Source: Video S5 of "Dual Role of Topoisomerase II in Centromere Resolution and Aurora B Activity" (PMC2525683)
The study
The authors deplete topoisomerase II by RNAi, or inhibit it with drugs, in cultured Drosophila S2 cells, and use live and fixed imaging to test what the enzyme does at centromeres and in chromosome segregation during mitosis.

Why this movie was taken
The text cites it as the control (not depleted of topoisomerase II) for comparison with depleted cells; the caption itself names no treatment. The S2 cells stably express GFP-α-tubulin (green, spindle microtubules) and CID-mCherry (red, centromeres). Left: merge of both colours. Right: the CID channel alone in white (the caption calls it CID-GFP, probably a slip for CID-mCherry). The caption says the two dots of a CID pair are labelled with the same colour. Scanning confocal; each z-stack is 10 optical sections over 10 µm. Printed clock in seconds, from −420 to 140; time 0 is set at anaphase onset. The caption says one stack every 40 s, but 29 frames over this range suggest about 20 s. No scale bar is visible.

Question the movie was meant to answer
How are centromeres positioned relative to spindle microtubules, and how do they move, as the cell goes through mitosis?

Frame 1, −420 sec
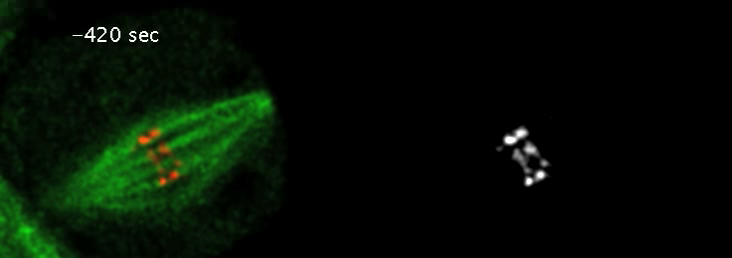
This S2 cell is at or close to metaphase, seven minutes before its sister chromatids separate. GFP-α-tubulin shows a bipolar spindle whose microtubule bundles converge on a sharply focused pole near the cortex; the opposite pole is more diffuse, perhaps because it lies partly outside the imaged depth. CID, the fly CENP-A histone, marks centromeric chromatin, on which the kinetochore assembles to capture microtubule plus ends.

The centromeres already occupy a narrow band across the spindle's middle. At both edges of this band, two CID dots sit side by side roughly along the pole-to-pole axis, as expected if sister kinetochores are bi-oriented, each tied to an opposite pole. Thick bundles running toward the band are probably kinetochore fibres, though individual attachments are not resolved, and the central centromeres overlap too much to pair confidently.

In bi-oriented chromosomes generally, fibres pull sisters apart while cohesin and any remaining DNA catenation resist, until separase cleaves cohesin at anaphase. Topoisomerase II removes catenanes and helps organise centromeric chromatin. This undepleted cell therefore provides the reference for centromere geometry, tension and segregation: do the sisters stay paired and aligned, then part cleanly toward opposite poles?

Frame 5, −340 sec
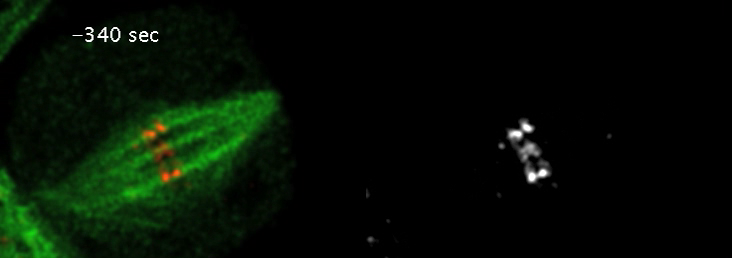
The cell holds metaphase: over these 80 seconds its centromeres stay in the same narrow band at the spindle equator and no sisters separate. The CID pairs at the two edges of the plate remain side by side along the spindle axis, shifting and tilting slightly without a lasting increase in spacing. That persistence strengthens the case for bi-orientation, with poleward pull from opposing fibres probably balanced by the linkage between sisters.

Attachment is now easier to see at one edge, where a tubulin bundle from each pole runs up to the CID pair, as expected of sister kinetochore fibres. A fainter CID spot lies just poleward of the other edge; it may be a centromere slightly off the plate or partly out of focus.

The less distinct pole briefly showed its fibres converging near the cortex, then blurred again, which favours the earlier idea that imaging depth, rather than poor focusing of microtubules, makes it look diffuse.

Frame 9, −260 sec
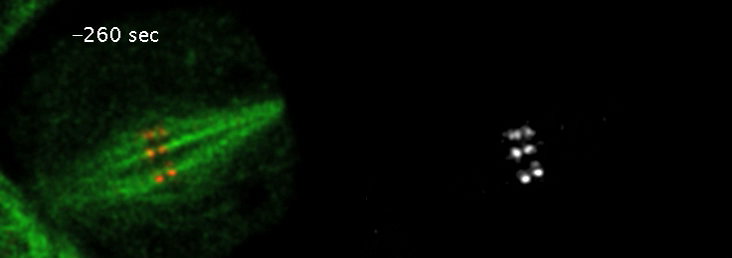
The cell is still holding metaphase, and bi-orientation now extends to the middle of the plate. The overlapping central centromeres have resolved into a distinct CID pair, giving three pairs lined up along the pole-to-pole axis. A bright tubulin bundle runs from the central pair toward the focused pole and a thinner one toward the other, as expected of sister kinetochore fibres pulling in opposite directions.

The central pair and its fibre brightened as one edge pair dimmed, so the spindle probably rolled slightly or its centromeres shifted in depth; this need not mean a new attachment formed. S2 cells usually carry more than three chromosomes, so other centromeres are probably overlapping or outside the imaged depth.

Spacing within the edge pairs shows no lasting increase, suggesting that the linkage between sisters still balances the pull. The faint spot poleward of the plate is no longer distinct, so it gives no evidence of a persistently misaligned chromosome.

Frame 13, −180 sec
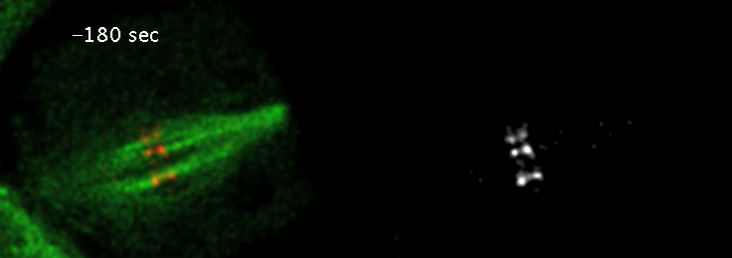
The cell is still in metaphase, its sister centromeres held under balanced opposing pull rather than separating. Spacing within the central CID pair fluctuates without a trend, so the linkage between sisters still resists the fibres. The pair at one edge is slightly wider at −180 sec, with faint CID signal joining its dots. This could be centromeric chromatin stretching briefly, or another centromere overlapping in projection; one time point cannot tell.

Bi-orientation is now clearest at that edge pair, where a bright tubulin bundle meets each sister from its own pole. The fibre toward the less distinct pole looks sharper than before, probably because it moved into better focus, though added microtubules are possible.

Fainter CID spots recur between the central and edge pairs, and the opposite edge briefly resolves into more than two dots. These support the earlier inference that more centromeres than the three obvious pairs share this plate. None strays visibly toward a pole.

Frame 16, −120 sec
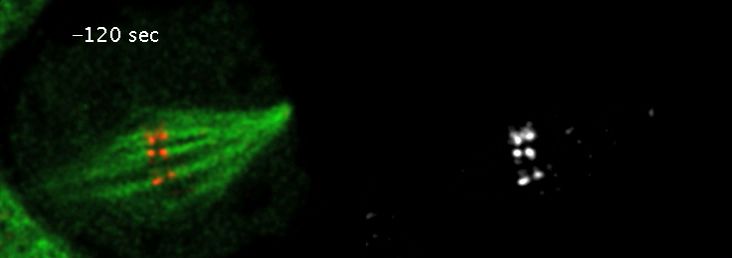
The cell is still in metaphase two minutes before anaphase, and its sister centromeres remain under opposing pull. The dots of the central CID pair stay almost equally far apart throughout. The wide edge pair tilts and its spacing fluctuates without lengthening further, yet it now sits about a fifth wider than in the first three minutes. The CID signal joining its dots is gone by −160 sec, so it marked either a brief stretch or another centromere overlapping in projection, not the start of separation.

That pair also lies about a tenth farther from the focused pole than at −340 sec. Slowly rising pull on this chromosome could do both, as could its axis tilting into the imaging plane.

Attachment at the opposite edge is easier to read: a CID pair has sharpened beside the central one, and the two have separate, roughly parallel tubulin bundles running toward the focused pole. With the third pair's fibre, this supports bi-orientation across the plate, although sharper focus probably contributes.

The linkage between sisters appears largely intact. Cohesin is probably still holding them, but the movie cannot distinguish its contribution from that of remaining DNA catenation.

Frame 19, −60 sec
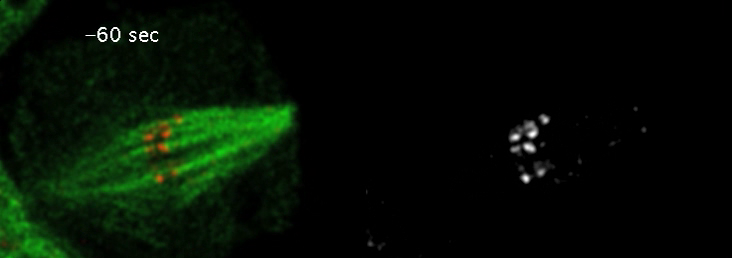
The cell remains in metaphase one minute before anaphase, with no coordinated parting of its sister centromeres. The lone edge pair is wider at −100 sec and back to about its earlier spacing at −80 sec, while the central pair changes little. An elastic linkage under fluctuating fibre pull would recoil like this, but it is a single time point, and faint CID signal overlapping one sister could also shift its apparent position. The pair beside the central one ends slightly wider, but overlapping CID signal makes it unsafe to call this the start of separation.

Beyond that pair, another CID dot resolves at the plate's outer edge and shifts slightly toward the focused pole. Fainter CID beside it could be its sister, making a tilted pair along the curved spindle margin; the dot could also be a centromere moving into better focus.

Bi-orientation is now especially clear at the lone edge pair: a long tubulin bundle runs from it toward the focused pole, with another toward the opposite pole. Sharper focus could explain this without added microtubules.

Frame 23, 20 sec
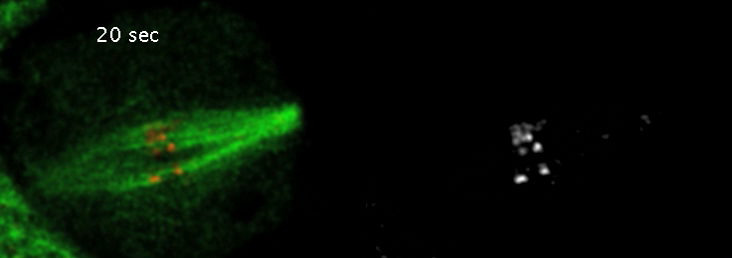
The cell is entering anaphase: the lone edge pair is losing the linkage that held its sisters together. Its CID spacing creeps up after −60 sec, first exceeds anything reached in metaphase at 0 sec, the printed anaphase onset, and is about one and a half times the −60 sec value by 20 sec, each sister having moved toward its own pole. Tubulin bundles still end at both sisters, so the same bi-oriented pull now moves them apart.

The probable trigger is separase cleaving cohesin after the anaphase-promoting complex destroys securin; complete parting also requires topoisomerase II to have removed the remaining catenanes. Neither step, nor the chromosome arms, is visible here.

The fibre to the focused pole has not shortened, because that pole has shifted outward at least as far as its sister moved.

The central pair widens little, and the opposite edge has become an unresolved CID cluster, so synchronous release across the plate is not yet shown.

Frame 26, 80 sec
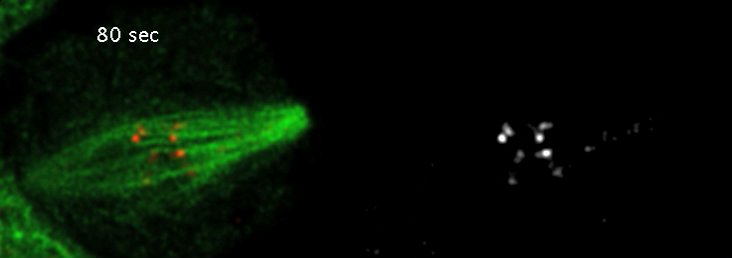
Sister centromeres now part across the whole visible plate, so the cell is in anaphase and release is no longer confined to the lone edge pair. That pair nearly doubles its spacing between 20 and 80 sec, faster after 40 sec. The unresolved CID cluster opens at 40 sec and has become two groups by 60 sec, a clear gap between them. The central pair also widens but lags, its sister facing the less distinct pole trailing the others. No CID dot stays stranded midway, although arm bridges would be invisible with this marker.

Tubulin bundles still run from the leading centromeres to the focused pole, as expected if kinetochores stay attached while moving. That pole moves outward by more than half the distance its edge sister travels, so the fibre shortens only slightly; the opposite pole also seems to extend. Early separation thus probably owes much to spindle elongation (anaphase B), likely through sliding interpolar microtubules, with a smaller contribution from fibre shortening (anaphase A).

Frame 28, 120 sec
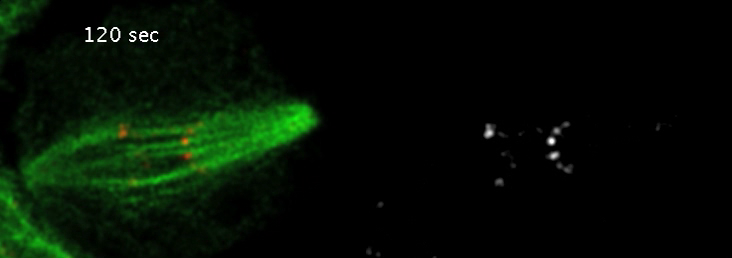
Anaphase movement continues and quickens, with the gap between sister sets widening by roughly half or more in 40 seconds, rather more of it after 100 sec than before. The central pair also widens but still lags: its sister facing the less distinct pole is now faint and innermost, perhaps pulled more weakly or out of focus.

The spindle halves behave differently. Toward the focused pole, sisters advance about as far as the pole itself moves outward, so their fibres barely shorten. The opposite pole, now sharper, moves little while its leading sisters advance about three times as far, so those fibres probably do shorten. Anaphase A thus contributes about as much as spindle elongation here, though that pole's earlier blur could skew the comparison. In other S2 cells the two movements usually run together (PMC3080273).

Such shortening generally reflects tubulin loss at kinetochores and poles. Bundles persisting between the sister sets probably include the interpolar microtubules that drive elongation. No bright centromere remains midway, consistent with resolved sister centromeres.

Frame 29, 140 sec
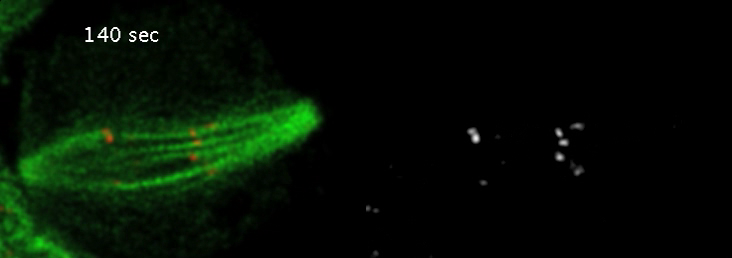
Anaphase accelerates: the gap between the outer sister centromeres grows by about two-fifths in 20 seconds, the fastest step so far, and the sisters facing the once-diffuse pole move farthest. That pole has moved only slightly outward and is denser in tubulin, so its fibres must be shortening, though it may also have come into better focus. Toward the focused pole, the outer sisters now move several times as far as the pole, so those fibres shorten too. Anaphase A therefore accounts for most of this step, where spindle elongation had carried much of the earlier movement.

Two leading centromeres, presumably from different chromosomes, sit together at the tip of a thick fibre with a tubulin gap just behind them, as expected of end-on attachment. Bundles between the sister sets persist and probably include the interpolar microtubules that lengthen the spindle.

The set near the focused pole shows about five CID dots, the other only three distinct ones plus faint, trailing signal that includes the central pair's dim sister. Depth probably explains this, but equal sharing cannot be counted here.

The movie ends with both sets still well short of their poles and no bright centromere stranded midway. That is the control behaviour, although chromosome-arm bridges would go undetected.

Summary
Sister centromeres, marked by CID, are pulled toward opposite poles by kinetochore microtubules while a linkage holds them together; losing that linkage turns balanced tension into segregation. From −420 sec until about 0 sec this S2 cell holds metaphase. Its centromeres occupy a narrow equatorial band, and the resolvable CID pairs lie along the spindle axis, with tubulin bundles reaching some sisters from opposite poles. The lone edge pair fluctuates and becomes about a fifth wider during metaphase, while the central pair does not.

The lone pair parts beyond its metaphase range from 0 sec, and separation spans the visible plate by 80 sec. It accelerates to the last frame, leaving two CID sets by 140 sec. Toward the focused pole, spindle elongation accounts for most of the movement until 120 sec; toward the other, fibre shortening probably contributes more after 80 sec, and in the last 20 seconds fibres shorten in both halves. Separase cleaving cohesin and topoisomerase II resolving catenanes are known requirements, but neither is visible here. Bundles between the sets probably include interpolar microtubules.

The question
The movie answers this partly, though clearly for the resolvable pairs. At metaphase, centromeres sit at the equator with sisters facing opposite poles (−420, −260 and −60 sec); at −260 sec, three pairs align along the axis near tubulin bundles. In anaphase, sisters move apart along the spindle, with fibres still reaching leading centromeres (80 and 140 sec). The visible CID forms two sets, with no bright centromere midway.

Congression precedes the movie, and arrival at the poles would follow it. Overlap and depth prevent following every pair, individual attachments are inferred, and chromosome arms are unlabelled. One control cell cannot show what topoisomerase II contributes; that requires the depleted cells.

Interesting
First, the distance from the lone edge pair to the focused pole grows by about a tenth between −340 and −120 sec, then stops growing, while the pair itself widens. This half-spindle may lengthen and pull harder before anaphase. Tilting into the imaging plane could look similar, though the central pair does not widen. Confidence is low to moderate; 3D pole tracking with tubulin photobleaching would test it.

Second, anaphase becomes asymmetric: after 80 sec sisters approach the once-diffuse pole while that pole moves little, whereas until 120 sec the focused pole moves outward with its sisters. In another cell of the same study imaged with these markers and no stated treatment (Video S7), both halves elongate first and then shorten their fibres to similar extents, so the asymmetry is not a general rule. Flux, depolymerisation or cortical pulling may differ between halves here. Confidence is moderate, because focus matters. Photoactivated tubulin marks and 3D tracking in many cells could separate these, alongside kinesin-13 depletion.

Third, the lone edge pair lengthens before the central pair, whose sister facing the once-diffuse pole lags. Linkage release may be staggered, or that kinetochore may be pulled weakly, perhaps by merotelic attachment. Confidence is low, since depth could mimic lag. Faster 3D imaging with a kinetochore marker, a chromatin label and a separase sensor would distinguish these.

